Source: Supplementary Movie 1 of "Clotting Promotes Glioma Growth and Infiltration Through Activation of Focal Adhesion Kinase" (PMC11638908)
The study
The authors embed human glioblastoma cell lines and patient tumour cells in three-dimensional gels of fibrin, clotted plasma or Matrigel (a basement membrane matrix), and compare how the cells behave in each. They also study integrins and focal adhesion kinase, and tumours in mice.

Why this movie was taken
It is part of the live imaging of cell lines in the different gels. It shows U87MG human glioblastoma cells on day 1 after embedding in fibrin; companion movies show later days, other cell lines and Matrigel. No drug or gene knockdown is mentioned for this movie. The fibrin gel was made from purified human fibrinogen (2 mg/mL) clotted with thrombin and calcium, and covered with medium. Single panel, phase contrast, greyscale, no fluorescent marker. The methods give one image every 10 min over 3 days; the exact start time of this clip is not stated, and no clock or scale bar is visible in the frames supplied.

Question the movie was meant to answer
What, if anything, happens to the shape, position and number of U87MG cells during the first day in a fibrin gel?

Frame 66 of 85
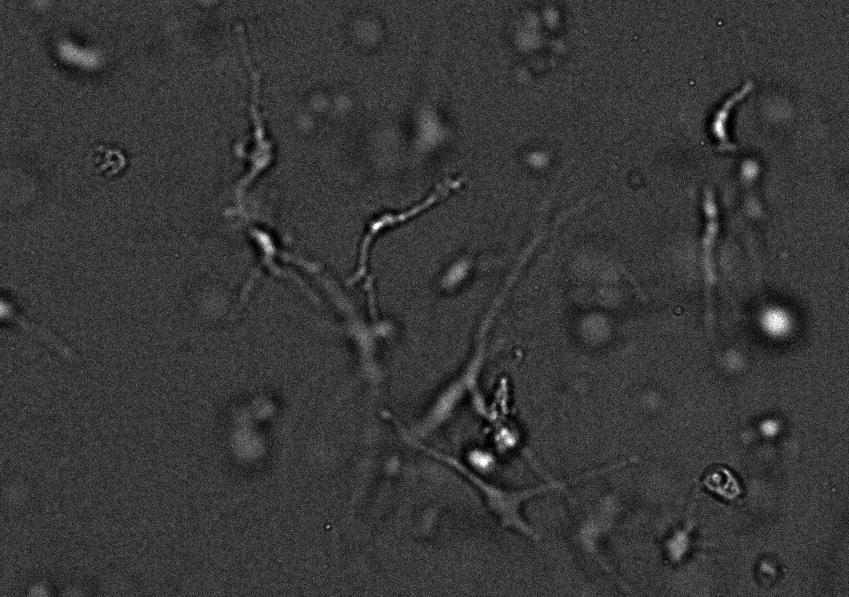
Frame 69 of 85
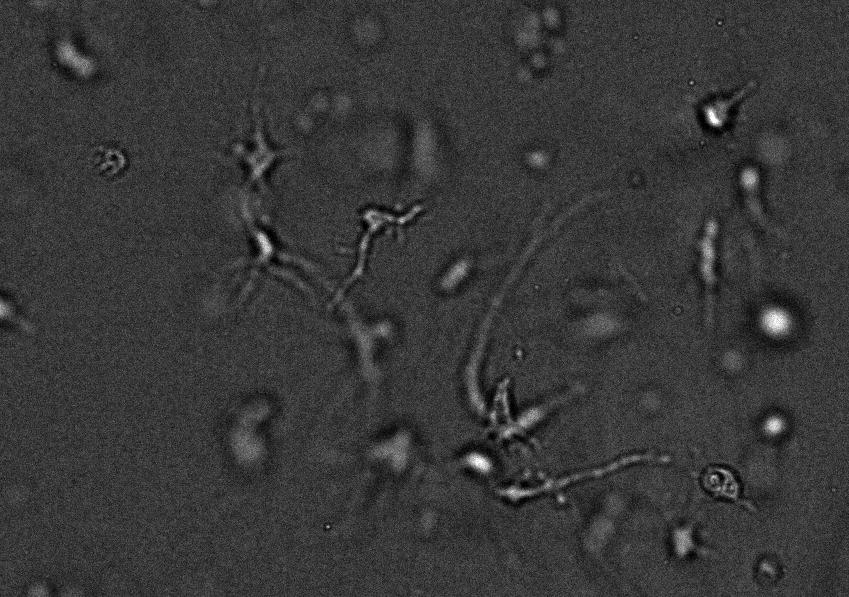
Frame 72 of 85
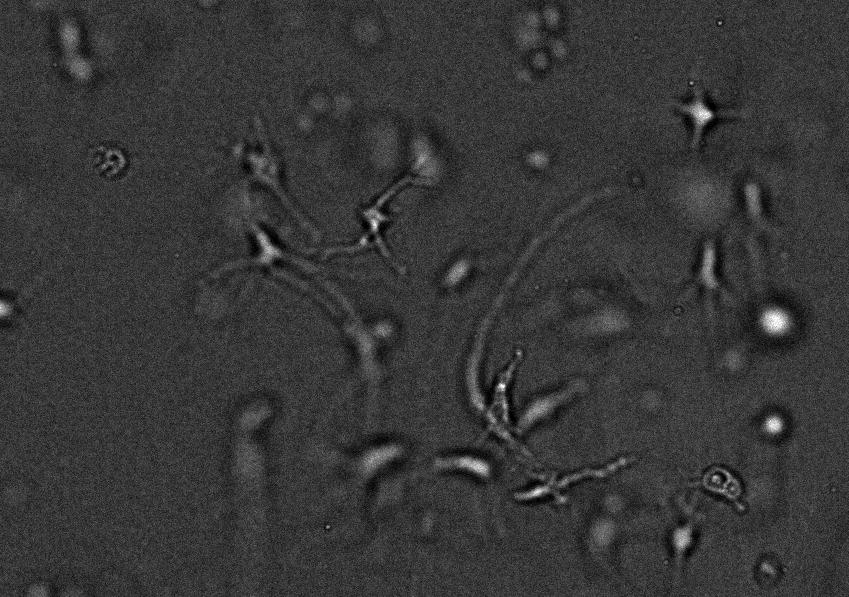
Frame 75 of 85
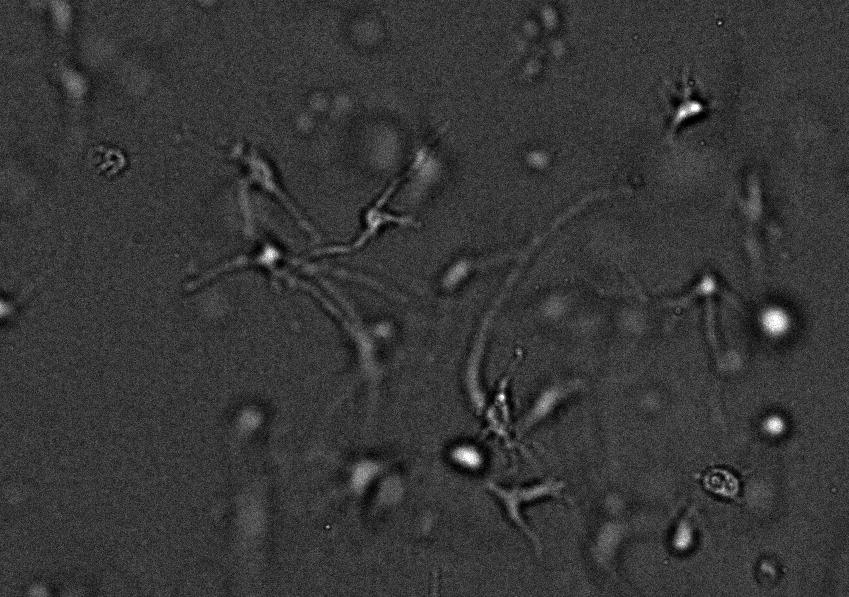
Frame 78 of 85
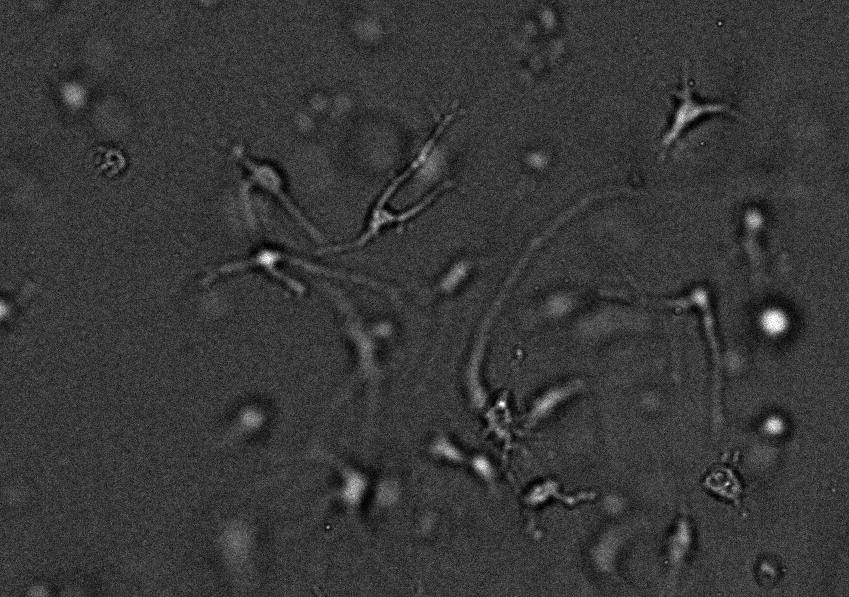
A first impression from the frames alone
A knob left behind by a moving cell stays fixed and is reached again by the same cell's process. Seen: as the granular cell moves down about one body length, it leaves a small knob that then stays put. By frame 72 a process from the cell reaches exactly that knob. The process fades at 78 while the knob stays, is back on the same line by 80-82, and is gone at 84-85. Inference: the knob is either a membrane or adhesion remnant that the cell finds again, or the end of a tether too thin to see that is refilled with cytoplasm. Either would be a local memory of an old attachment site. Retraction fibres and migrasome-like remnants are known in other migrating cells; their identity here is unknown.

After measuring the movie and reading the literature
Tumour cell's process returns to knob left behind
One brain-tumour cell moving in a fibrin gel left a tiny fixed knob behind and later sent a process back to it, but whether a hidden thin strand, leftover material or chance explains the return could not be decided.

What cannot be decided comes first: this movie has no depth, no label and one event, so whether a strand joins the knob to the cell, and whether such knobs are reached more often than chance, are untested. The one strand test available was negative beyond 17 px.

Early in the movie a granular U87MG cell sits beside a curved spindle-shaped cell. Around frames 64-66 it draws downward about a body length and leaves a small round knob where its upper edge had been. The knob is real: in 19 of 20 frames from 66 on it stays within about one pixel in a field that hardly drifts. It was not visible there in the first 13 frames, and a spot seen at 64-65 lay 2-3 px nearer the cell. That favours something the cell had held, but the site was never clearly exposed beforehand, and in movie 4 ordinary specks are uncovered in the same way.

The cell then sends a process back. It is strong at 71-73, weaker at 74-75, clear at 76-77, lost at 78 and present at 79-81. At 82, contrary to the first reader, it runs 8-10 px to the left of the knob and beyond it. By 83 it has nearly withdrawn. So there are two contact periods, one single-frame fade and one miss, in one cell.

A faint stub on the knob points towards the cell in 8 of 9 process-free frames, above all of 250 quiet sites, but 5 of 24 other spots in the field show as much ridge at that angle. Further out the line is no brighter than background. I therefore lean only slightly to an anchored retraction fibre that the cell follows or refills (about 40%), over a detached remnant met because the cell re-extends into the space it had just left (about 35%). Debris is possible; memory without a connection is least supported.

The full sequence did not recur in the three movies searched. One U87MG cell in Matrigel also left a fixed knob, which no process clearly reached.

The paper describes extensions that grow and retract and plots their number, length and integrin dependence; the knob and return are in none of the passages or figures I opened. Retraction fibres and migrasomes are known in U87MG cells, and reuse of tracks or footprints in other cells. What is left as new is one possible return, useful as a prompt for membrane-labelled imaging.

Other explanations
1. Detached remnant or migrasome-like body; the process re-extends into the space just vacated and meets the knob by geometry (about 35%). For: process goes back into the cell's former position; no strand at 17-27 px; miss and overshoot at 82. Against: short stub on the knob; process ends at it in many frames.
2. Debris or gel speck uncovered when the cell left, alignment by projection (about 18%). For: static specks are common; movie 4 has several at or under a cell that show when it leaves; in the main movie a pre-existing ring at about (636,226) comes to lie at the end of a long process in projection; site never clearly visible before the cell left. Against: not seen in frames 1-13; apparent 2-3 px shift as the cell detached.
3. True local memory with no physical connection (about 4%). For: return to the same point. Against: 1 event, one-frame fade, no comparison with chance.
4. Focus change alone (about 3% for the whole sequence, but plausible for the fade at 78). Against: the cell top is visibly withdrawn at 66-70 and 83-85.

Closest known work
Nearest opened: PMC10826056 (passages): live imaging of retraction fibres and migrasomes in U87MG and LN229 glioblastoma cells, reduced by ITGA5 or TSPAN4 knockdown. Same: cell line, remnants left behind. Left as new: a possible return of the same cell's process to a remnant, in fibrin, n = 1.
PMC10431708 (passages): fibroblasts leave integrin beta5-anchored membrane tracks from retraction fibres, also in 3D collagen, stable for days, steering cancer cells; called a spatial memory. Differs: another cell reads the track.
PMC8257581 (passages): MDCK cells return within ground they visited because of deposited footprints. Same: own path reused. Differs: whole-cell motion on micropatterns.
PMC4167701 (passages): filopodial beta3-integrin adhesions meet a cyclically protruding edge in fibroblasts on fibronectin. Differs: 2D, seconds to minutes.
PMC7190671 (abstract only): exosomes and pathfinding in migrating cells.
PMC11473597 (abstract only): migrasomes arise at tips or junctions of retraction fibres.

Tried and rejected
Stage drift: rejected. Speck already visible at the start: not supported, but the site is not clearly exposed. First spot detector missed the knob, so its lists were not used; a second found it. First stub nulls gave no significance and were contaminated by neighbouring processes; low-variance windows replaced them. Continuous strand through the gaps: not detected (p 0.36). Stub as a feature special to the knob: weakened, 5 of 24 other spots match it. Return more often than to random points: cannot be tested with one event.

